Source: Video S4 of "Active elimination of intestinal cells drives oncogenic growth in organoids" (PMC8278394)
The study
The authors grow normal (wild-type) mouse small intestine cells together with mouse intestinal cancer cells, as 3D organoids or as flat enteroid monolayers, and ask how the two populations affect each other.

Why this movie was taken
It is part of the basic description of the flat monolayer model. Dissociated single cells of both types were plated together on a matrix-coated imaging plate (about 4000 wild-type and 1000 cancer cells per well in the general protocol). Wild-type cells carry membrane-bound tdTomato (shown magenta). Cancer cells, from Villin-CreERT2 Apc fl/fl Kras G12D/WT Trp53 fl/R172H mice, carry Dendra2 (green). No drug treatment is mentioned. Single panel, confocal time-lapse, 20x objective. The printed clock runs from 00:00 to 60:00, most likely hours:minutes, which over 241 frames gives about 15 min per frame. Time zero is the start of the clip, not necessarily of plating. Scale not stated. Any arrowheads mark wild-type cells the authors chose as examples.

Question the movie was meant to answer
How do wild-type cells and cancer cells behave over time when they share one monolayer?

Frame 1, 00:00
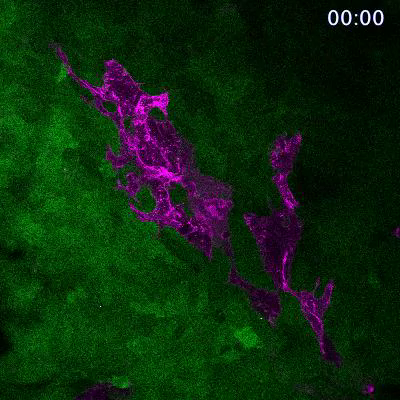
The intestinal lining is a single sheet of polarised epithelial cells, tied together by adherens and tight junctions and anchored to matrix. In the gut, Wnt-driven stem cells in the crypts replenish it, and surplus cells leave by extrusion without breaking the barrier. Here wild-type cells, outlined by membrane tdTomato, share such a sheet with Dendra2-expressing cancer cells. Apc loss keeps Wnt signalling on without the niche, Kras G12D drives growth signalling, and mutant p53 weakens damage checkpoints. The experiment asks whether the two populations merely coexist or whether contact changes the survival, shape or position of either.

At the start of the clip, the wild-type cells are already a minority embedded in a broad Dendra2-positive population. They hold together as one elongated island and a neighbouring chain of cells joined by narrow bridges. Their outline is ragged, with thin tails reaching between cancer cells, so the boundary is interdigitated rather than smooth, which gives the two populations extensive contact. Several gaps in the island contain Dendra2 signal, probably cancer cells enclosed by wild-type membrane. Most wild-type cells are spread and attached, with no clear wave of rounding or fragmentation. Whether the stretched shapes reflect migration, pulling or squeezing by neighbours cannot be told from one frame.

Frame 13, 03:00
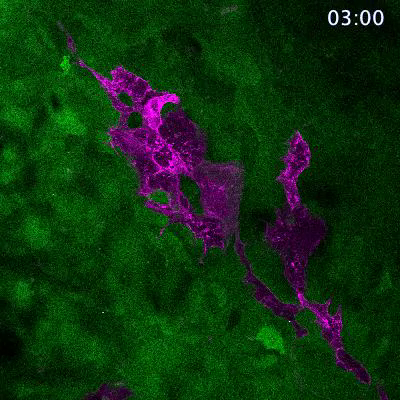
The wild-type cells are remodelling rather than dying: over three hours they stay attached and connected while their edges and contacts change continuously. On the island's left flank, a lobe that began as a narrow protrusion broadens into a sheet and fills the notch below it, probably by actin-driven lamellipodial spreading. Just below, the membrane rim around one Dendra2-positive pocket thins on its outer side but stays closed, so the cancer cell there, if it lies in this plane, remains enclosed. The upper pockets are so dim that they may be gaps or out-of-focus cells rather than enclosed cancer cells.

In the neighbouring chain, the triangular cell widens while the cells below become longer and thinner, yet their bridges hold, suggesting that adhesion transmits tension. A bright Dendra2 cell shifts the same way as this chain, whereas much of the rest of the sheet moves less, so local tissue flow probably contributes. Active wild-type migration and pushing by cancer cells remain hard to separate, and no wild-type cell is clearly lost.

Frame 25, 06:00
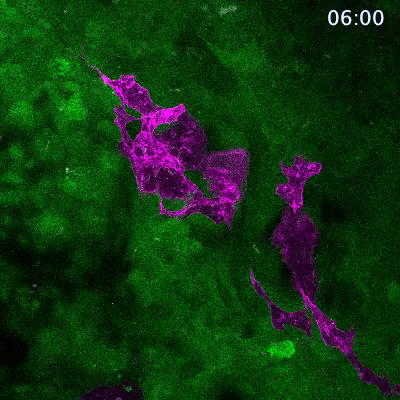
The wild-type population is compacting and starting to fragment, without visible cell death. The main island draws in: its upper tail shortens while a bright Dendra2 cell beside it stays put, the left-flank lobe withdraws within about the first hour, and fine processes along the lower edge disappear. The earlier spreading was therefore temporary. Membrane tdTomato becomes denser inside the island, probably because cells crowd or overlap.

The thin cell nearest the island's lower end loses its link by about 04:30. Its freed end then recoils away, as expected if stretched adhesions gave way. The lower chain and a nearby bright Dendra2 cell shift together away from the island, so tissue flow probably helped pull the link apart. The triangular cell narrows and lengthens.

Dendra2-positive tissue fills the vacated space, but whether it pushes or follows the retreat is unresolved. The lower Dendra2-positive pocket remains rimmed by wild-type membrane, so this enclosure outlasts the reshaping around it.

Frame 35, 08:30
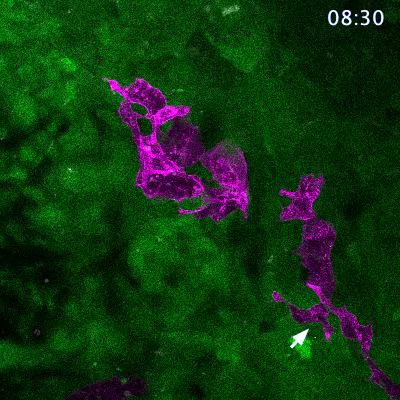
The wild-type cells keep drawing in, and those in the chain become thinner and more branched while remaining connected. The marked cell, whose link to the island broke earlier, steadily shortens its freed arm, which now ends in a small knob on a thin neck. From about 07:45 its lower corner also draws out into a narrow, knob-tipped process. Because the tip lags as the cell body narrows, this may be a retraction tail, though active protrusion is possible. Neither knob has visibly detached, so there is no evidence yet of fragmentation or death.

The broad cell above narrows and the top cell moves down toward it, so the chain shortens as it drifts away from the island. The bright Dendra2 cell travels with it, again favouring shared tissue flow plus contraction. The island's upper tail collapses to a blunt stub and its left side moves inward, while its right edge barely moves. Dendra2 tissue occupies the vacated ground, but whether it is pushing remains unresolved.

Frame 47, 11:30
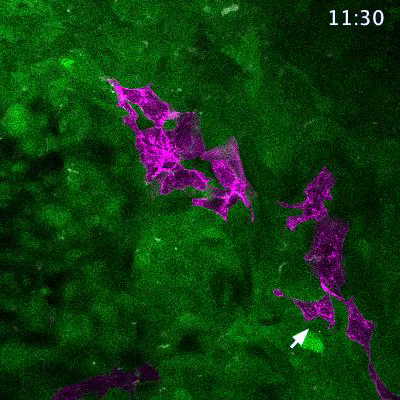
The wild-type cells are still being compacted and drawn out, but they survive as attached, connected groups. In the island, the lower-left corner moves inward and a side arm near the top retracts by about 10:00. Membrane tdTomato thickens into a dense mesh on the left, consistent with crowding, folding or overlap. Two small upper pockets merge around 10:00, and the lower Dendra2-positive pocket opens outward at about 10:30. Wild-type cells can therefore break and remake these rims, and enclosure of cancer cells is not stable.

The chain drifts farther from the island with the bright Dendra2 cell, which again favours shared tissue flow. The marked cell's body moves with it while its knobbed tip stays nearly fixed, stretching the neck into a thread. The tip is probably anchored to matrix or neighbours, so this arm is no longer shortening. Its lower process is reabsorbed into the cell corner, as expected for a retraction tail. Neither process has visibly shed a fragment.

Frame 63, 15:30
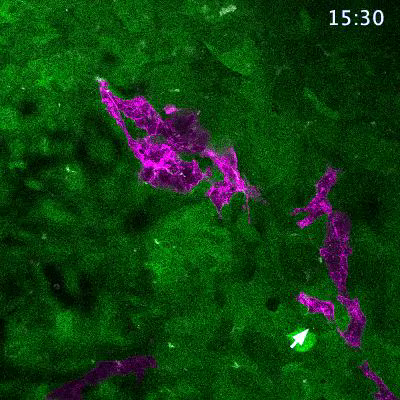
The wild-type cells now fragment into smaller groups as cell shortening and link rupture continue, still with no clear death. The marked cell's anchored tip holds until about 12:45, then creeps toward the body and the knob is absorbed, leaving a short rod. Its anchor therefore probably slipped or released, so the stretched arm was only temporarily held, and no piece is shed. This cell also loses its broad contact with the chain, keeping at most a faint lower thread. The thread below the chain's lower cell breaks at about 13:15, and a gap with Dendra2 signal separates the ends.

The broad chain cell narrows while the bright Dendra2 cell rounds and shifts slightly the opposite way. Shared flow therefore explains this interval poorly; local contraction or lateral squeezing is more likely.

In the island, the left strand straightens as if under tension, the lower-left lobes pack into a rounded, membrane-dense mass, and the lower-right part retracts its side arm. The island remains connected through its upper bridge.

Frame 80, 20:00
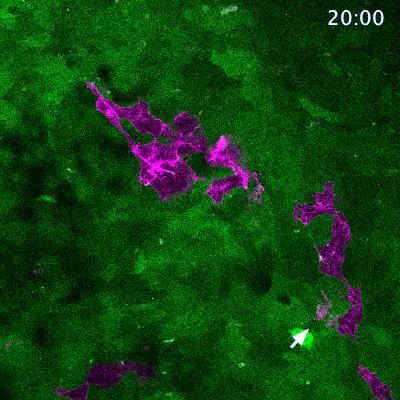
The first wild-type cell now appears to die, after hours of isolation and shortening. The marked cell contracts from a rod into a compact body by 17:45 and an oval by 18:30. It keeps its outline for about an hour, shrinks slightly at 19:30, and by 19:45 has broken into dim, granular pieces. This sequence suggests apoptosis, possibly with extrusion, although no death marker or depth view confirms either. Dendra2 signal within its outline stays below that of the surrounding cancer cells until the break-up, then rises to nearly their level by 20:00. Cancer-cell tissue therefore probably covers or fills its place as it disintegrates; engulfment is not resolved. Losing its neighbours may have deprived it of survival signals, but that is a guess.

The island's right part separates from the upper bridge by about 17:15, thickens and loses most of its lower tails. By 20:00 its edge again lies close to the main body, and a granular patch beside its far end may be shed membrane. A small membrane-dense knob left where the upper side arm had retracted is gone by 17:30, either shed or absorbed. Compaction is not uniform: the lower-left mass spreads into a broad polygon. In the chain, the broad cell bends around a Dendra2-positive pocket while its bridges hold, consistent with local indentation by a cancer cell.

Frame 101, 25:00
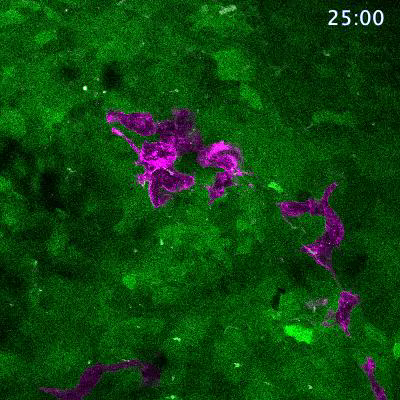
The dead wild-type cell is being cleared slowly while its surviving neighbours keep contracting and losing links. The marked cell's remains dwindle to two small granular patches but stay near where it broke up, so they were not simply shed into the medium. They may be trapped in the sheet or taken up by neighbours; no engulfment is resolved.

The island's upper corner retracts steadily toward the main body, leaving a few specks, possibly shed membrane, near its old tip. The left strand thins but holds until at least 24:00. By 25:00 its upper junction has parted, leaving a knob-tipped free end and opening the pocket, as expected if a stretched adhesion failed. The right part curls into a dense hook and again touches the body, so compaction can also restore contact.

In the chain, the broad cell narrows and its lower bridge thins to a thread, leaving the lower cell nearly isolated. Dendra2 tissue fills the vacated ground, but no other wild-type cell clearly dies.

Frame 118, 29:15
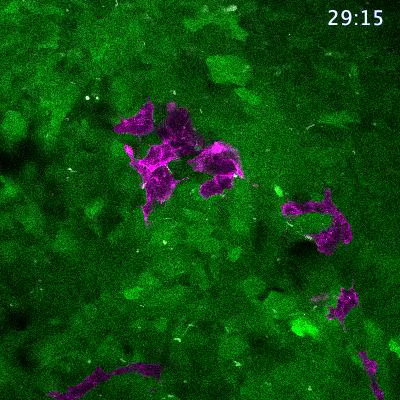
The wild-type cells keep separating into smaller units, but they also re-spread locally, and no second death is visible. The chain's lower thread parts between about 25:45 and 26:45, and the tail above it pulls back into a blunt edge, mostly between 27:45 and 28:30. That fast retraction suggests released tension and leaves the lower cell isolated, much as the marked cell was before it died. The thread parts where a region dark in both channels is darkening beneath the broad cell. A gap or local lifting of the sheet may have added strain, though this is only a coincidence in place and time. The isolated cell shortens and sends a process over one of the dead cell's two patches, which is no longer distinct. Uptake by this wild-type neighbour is possible, but simple overlap would look the same.

In the island, the upper corner cell becomes triangular and loses visible contact with its dim neighbour by about 28:30. The strand's free end shortens and thickens gradually, consistent with retraction of a now unanchored process. The lower polygon withdraws its right lobe while drawing out a thin tail between cancer cells, whether by protrusion or squeezing. Meanwhile the right part's hook fills into a broader sheet, so its curling was not a step toward death.

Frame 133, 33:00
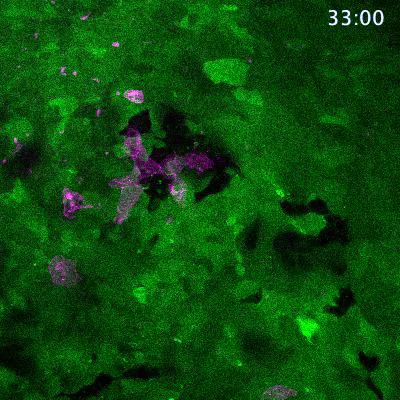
Until 32:30 the wild-type cells survive in a quieter phase of local remodelling, and the sudden loss of their tdTomato by 33:00 is unlikely to be mass death. Isolated cells and connected groups lose the signal together, yet Dendra2-free silhouettes keep nearly the same outlines for the upper triangular cell, the arched chain, the isolated lower cell and others. The cells therefore probably still occupy the sheet. A focal or channel mismatch would explain this, with the new tdTomato bodies perhaps lying at another depth; whether they are debris or living cells is unclear.

Before that switch, the island's free strand is gradually drawn in to a shorter, pointed end, while the polygon below narrows but keeps its thin tail. The triangular cell persists without visible contacts, so isolation does not quickly kill every wild-type cell. Its dim neighbour's upper tip condenses into small, bright rounded bodies by 32:30, possibly blebs or fragments, without visible collapse of the cell.

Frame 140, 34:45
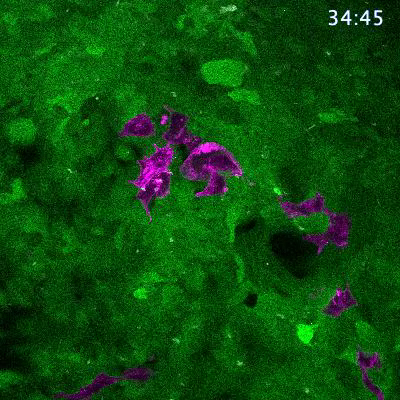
The wild-type cells are alive and still remodelling, since their membrane tdTomato returns by 33:15 in the same cells and places. The one-frame loss was therefore a focal or channel mismatch, and the unfamiliar tdTomato bodies, which vanish with it, say nothing about new wild-type cells or debris in this plane.

In the island, the triangular cell withdraws a short lower process and remains isolated. Its dim neighbour narrows at the top, leaving the bright bodies clearly separate by 34:00. They are probably shed membrane, but the cell persists, so this is not yet death. The right part resolves into a broad cap on a narrower stalk, and the left mass keeps its spiky edges and tail, as expected for adhesions that hold while cells contract.

Beside the chain, the dark region that had been present there for hours deepens and becomes sharply rounded from about 34:00, while the chain's lower edge draws into a point. Fluid lifting the sheet or a gap in it could explain this; depth is needed to distinguish them.

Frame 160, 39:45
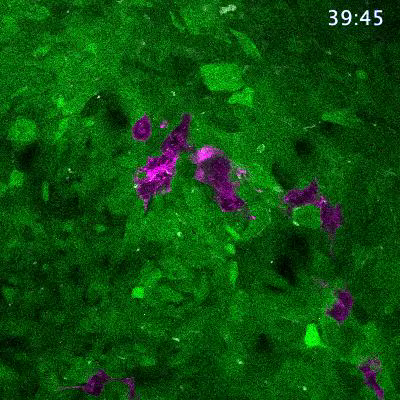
The wild-type cells keep shrinking their footprint, yet two units also reach outward, and no second death is visible. The isolated triangular cell contracts by about 30% to a small teardrop, mostly after 36:30. The marked cell compacted similarly before dying, but this one's outline is still intact. Its dim neighbour stretches upward and closes against the left mass, whose tail shortens, so contact is being regained as well as lost.

The island's right part changes most. Its cap narrows and its outer corner withdraws, leaving specks that are probably shed membrane, while the stalk widens and extends toward the chain, with a thin tip by 39:00. The chain also moves toward it, continuing a return that reverses its early drift. The cancer sheet around the chain shows no matching coherent shift, so contraction or migration of the chain cells is a better guess than a reversal of tissue flow.

The dark region beside the chain partly fills, darkens again and becomes diffuse, while a smaller gap nearby closes late. Fluctuating fluid under the sheet would fit better than a stable hole, though focus could contribute.

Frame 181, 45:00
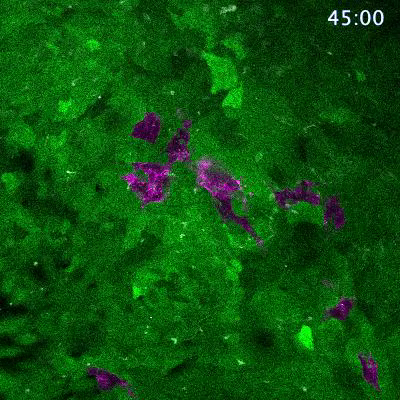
The wild-type cells are still changing shape in both directions, and none clearly dies. The isolated triangular cell re-spreads from its teardrop into a broad polygon, mostly after 43:15, regaining the footprint it had before. Its compaction was therefore reversible, unlike the marked cell's, and isolation does not commit a cell to death.

The island's right part splits its behaviour. Its cap flattens, while the stalk extends away from it and thins into a long process by 45:00. A Dendra2-positive pocket deepens between them from about 44:00, so a cancer cell may be wedging in, or filling space as the stalk stretches. The left mass withdraws its lower tail and opens a notch as its dense mesh loosens and dims, though bleaching or focus could add to the dimming.

The chain's upper bridge is no longer visible at 45:00, and the isolated lower cell shrinks. A bright Dendra2 cell above the island also becomes concave, so cancer cells change shape too; whether its neighbours pull or press on it cannot be told.

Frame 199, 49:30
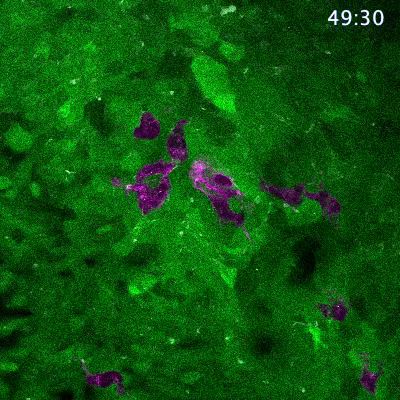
The wild-type cells keep contracting and re-spreading without clear death, and now rearrange around cancer cells again. In the island, the left mass narrows and its notch closes over by about 48:00 into a pocket with a Dendra2-positive centre, rounder by 49:30 and rimmed by wild-type membrane, so a cancer cell is probably enclosed or overlapped. From about 47:30 the mass also draws out a leftward process, knob-tipped by 48:15, which looks like a retraction tail. The right part's stalk broadens as its long process shortens to a thread, so that reach was temporary.

The chain's upper bridge is visible again by 45:45, so its loss at 45:00 was brief or only apparent, though the bridge later thins again under probable tension. The isolated lower cell gains a separate-looking side piece, either a lobe or an early fragment.

Cancer cells remodel too: the bright concave cell above the island and its smaller neighbour become flush, while the one near the isolated cell dims and frays after 48:00, perhaps dying or thinning out. The dark region sharpens again by 47:15, consistent with recurrent fluid lifting or a gap.

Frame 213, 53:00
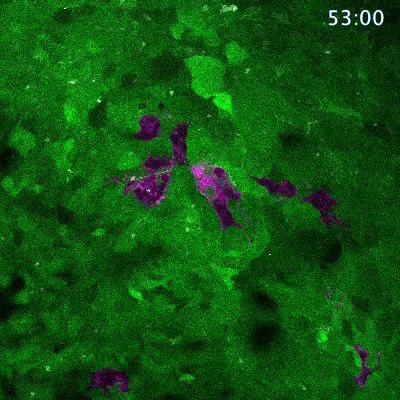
A second wild-type cell now appears to die, about 25 hours after it lost its last visible contact. The isolated lower cell is still a compact body at 50:45, shrinks to two small bodies at 51:00, and by 51:15 only dim granular pieces remain, which fade further. Other wild-type cells keep their membrane tdTomato, so a focus loss like the one at 33:00 does not explain this. The break-up resembles the marked cell's and fits apoptosis, and the side piece was probably an early fragment. The long delay suggests isolation alone does not set when a cell dies. The frayed cancer cell beside it condenses to a small bright body over the same period, so local damage, not only competition, is possible.

The chain's upper bridge, still a thin strand at 51:45, parts by 52:30, separating its last two cells. In the island, by contrast, the left mass closes its pocket, so that enclosure was again temporary, and its dim neighbour straightens into a rod whose base nearly meets the right part.

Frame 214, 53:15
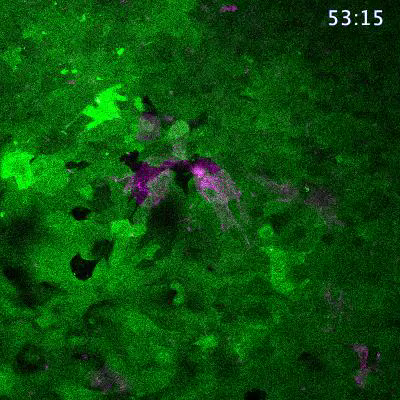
The wild-type cells are probably unchanged over these 15 minutes. The apparent replacement of the cancer-cell sheet is best read as a mismatch in the Dendra2 channel, the reverse of the tdTomato mismatch at 33:00. Membrane tdTomato still outlines the isolated upper cell, the island's left mass, the right part with its thin thread, and the two separated chain cells, all in place. The second dead cell's faint granular remains also persist.

By contrast, bright Dendra2 cells across the sheet vanish while jagged and rounded ones appear elsewhere, and new Dendra2-free holes open. A confluent epithelium could not exchange this many neighbours so quickly while the wild-type cells between them stayed still, so a different depth or a misregistered image is more likely.

The sudden Dendra2 overlap with wild-type cells therefore does not show engulfment or cancer cells crawling over them, and the new holes do not show cancer-cell loss. No further death is visible.

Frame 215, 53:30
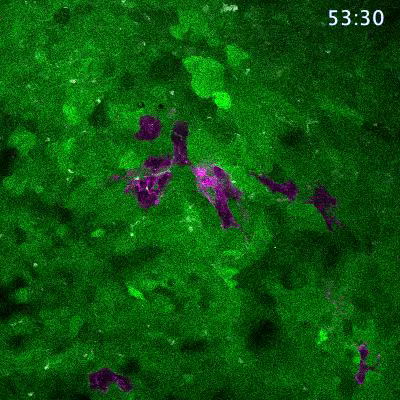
The wild-type and cancer cells are essentially unchanged, and the cancer-cell sheet is intact. Its familiar Dendra2 pattern is back after 15 minutes, including the bright cell and its smaller neighbour above the island, while the jagged cells and sharp holes of 53:15 are gone. This supports a one-frame mismatch in the Dendra2 channel rather than real cell exchange.

The isolated upper cell, the rod-shaped neighbour, the two separated chain cells and the more distant wild-type cells again fill Dendra2-free gaps that match their tdTomato outlines. They therefore still hold their own places in the sheet, with no sign that cancer cells have engulfed or covered them. Dendra2 signal still overlaps the island's right part near its top and a thin seam across the left mass, where cells may be layered or folded, though depth is unresolved.

The second dead cell remains only as faint specks, and no further wild-type cell has died.

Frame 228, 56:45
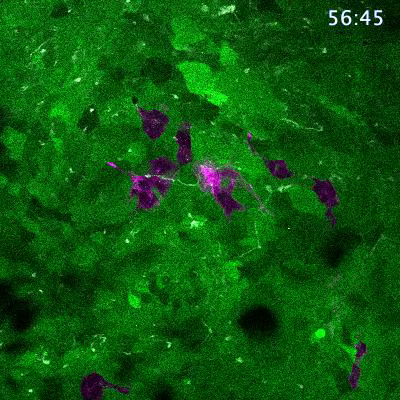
The surviving wild-type cells are drawing out thin processes as their bodies compact, with no new death. The upper chain cell pulls its upper end into a narrow tail, mostly between 54:30 and 55:45. By 56:45 its body has contracted to a small diamond, while the knob-tipped tail stays nearly fixed. This fits an anchored tip under tension, though active reach cannot be excluded. The isolated upper cell is round until about 55:00, then sends a short process to a nearby Dendra2-free spot, again showing that rounding is reversible.

In the island, the rod's base loses its near-contact with the right part by 55:00. The right part bends into an arch around a Dendra2-positive pocket and trails a long thread. Thin strands bridging the island and scattered over the sheet carry signal in both channels; they could be autofluorescent debris or mucus, so they are not proof of restored wild-type contact.

The condensed cancer cell is now a smooth bright sphere, which favours death over thinning out.

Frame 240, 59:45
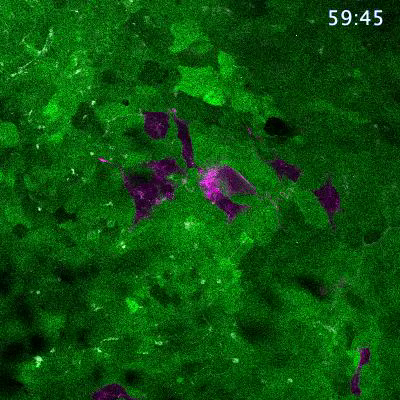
The surviving wild-type cells re-spread and regain near-contacts instead of dying, so their compaction is still reversible at the end of the clip. In the island, the right part fills its arch with a thin tdTomato-positive sheet by about 58:15, as its long thread fades to fragments. Dendra2 signal persists within the sheet, so it probably overlaps a cancer cell. The rod lengthens and thins: its base again nearly meets the right part, and its knobbed tip approaches the isolated upper cell, which has lost its short process. The left mass spreads and its lower corner draws to a point, while a shadow dark in both channels spreads over its upper side, perhaps from local lifting or fluid.

The upper chain cell widens again as its tail thins and breaks up, consistent with released tension. The strand that seemed to bridge the island coils and largely disappears, favouring debris or mucus. The condensed cancer cell flickers and is gone by 59:45, probably loose or shed.

Over the clip, wild-type cells lost links and two apparently died; whether cancer cells caused this needs a wild-type-only comparison.

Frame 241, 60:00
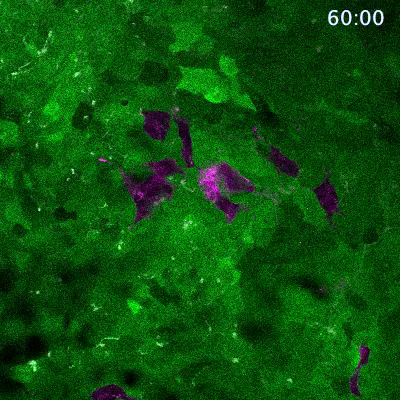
The wild-type cells survive to the last frame, with only local reshaping in the final 15 minutes and no new death. In the island's right part, the outer lobe of the thin sheet is now mostly free of Dendra2 signal, while the pocket beside its membrane-dense side stays Dendra2-positive. The overlap I described at 59:45 was therefore partial or brief, and could come from a small focal shift. The rod's base still almost meets this part. The upper chain cell narrows into a bar whose thinned tail persists as specks, so its re-widening was short-lived.

Above that cell, the gap dark in both channels turns small and diffuse as a bright cancer cell beside it shows a pointed edge facing it. The cancer cell may be spreading into the space, but fluid draining from under the sheet or a change in focus would look similar over one frame.

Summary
The intestinal epithelium holds together by balancing contractile tension against junctions and matrix anchors. Here, wild-type cells begin as one elongated island and a linked chain, interdigitated with a broad sheet of cancer cells. The island compacts by 06:00. Links then fail one by one: the marked cell loses its island link by about 04:30, the thread below the chain's lower cell breaks at about 13:15, the island's right part separates by 17:15 (later touching again), its left strand parts by 25:00, the chain's lower thread parts by 26:45, and the chain's last bridge breaks by 52:30. Retraction of freed ends suggests these links were under tension.

Dendra2-positive tissue fills the vacated ground. One isolated wild-type cell rounds up from 17:45 and breaks apart by 19:45, and another breaks apart between 50:45 and 51:15, both resembling apoptosis. The others contract, re-spread and sometimes regain contact. By 60:00 they remain as small, mostly separate units. Single-frame signal losses at 33:00 and 53:15 were channel or focus mismatches, not biology.

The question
The movie answers partly. In a shared monolayer, wild-type cells become elongated and branched, separate into small units (compare 00:00, 15:30, 34:45 and 60:00) and lose footprint, which roughly halves by about 40:00; later values are less certain because tdTomato dims. Two apparently die (15:30–20:00 and 50:45–53:00), and these were single small cells, so contraction of attached cells accounts for more of the visible loss, although unseen loss from the crowded island is possible. The cancer-cell sheet stays continuous apart from changing dark regions, deforms locally and occupies the space left behind. Its Dendra2 signal rises by about 70% over the first 40 hours, as expected if cancer cells multiply and pack more tightly, though reporter expression or focus could contribute. This fits wild-type cells being outcompeted, but the movie does not show that cancer cells cause it: it has no wild-type-only control, death marker or depth view, and covers one field. In the same study's 3D movies, a pure wild-type organoid enlarges over 55 hours while wild-type patches in a mixed organoid narrow as cancer cells expand, which supports competition but in a different geometry. Pushing by cancer cells and wild-type retraction remain unresolved, and at least one cancer cell also disappeared.

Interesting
1. Isolation and compaction do not commit a wild-type cell to death. The triangular cell shrank to a teardrop after 36:30, then regained its footprint by 45:00, while the second dying cell survived about 25 hours alone. Survival may depend on matrix adhesion or internal stress. Confidence is high for the behaviour, low for the cause. Test: live caspase and stress-kinase reporters, with adhesion manipulated.

2. I noted no clear wild-type division in 60 hours, although intestinal stem cells normally cycle about once a day and transit-amplifying cells every 12–16 hours (PMC3983678). These cells may have differentiated, arrested or changed state. Confidence is low, because a membrane label can miss mitosis. Test: a nuclear cell-cycle reporter, EdU and stem or fetal-like markers, in mixed and pure cultures.

3. Regions dark in both channels repeatedly sharpen, fade and reappear from about 26:00, perhaps fluid-filled domes lifting the sheet, as confluent epithelia in culture can form (PMC10690596). The first darkens where the chain's lower thread parts, so local lifting could strain wild-type links. Confidence is low to moderate. Test: z-stacks with a fluid dye and blocked ion transport.

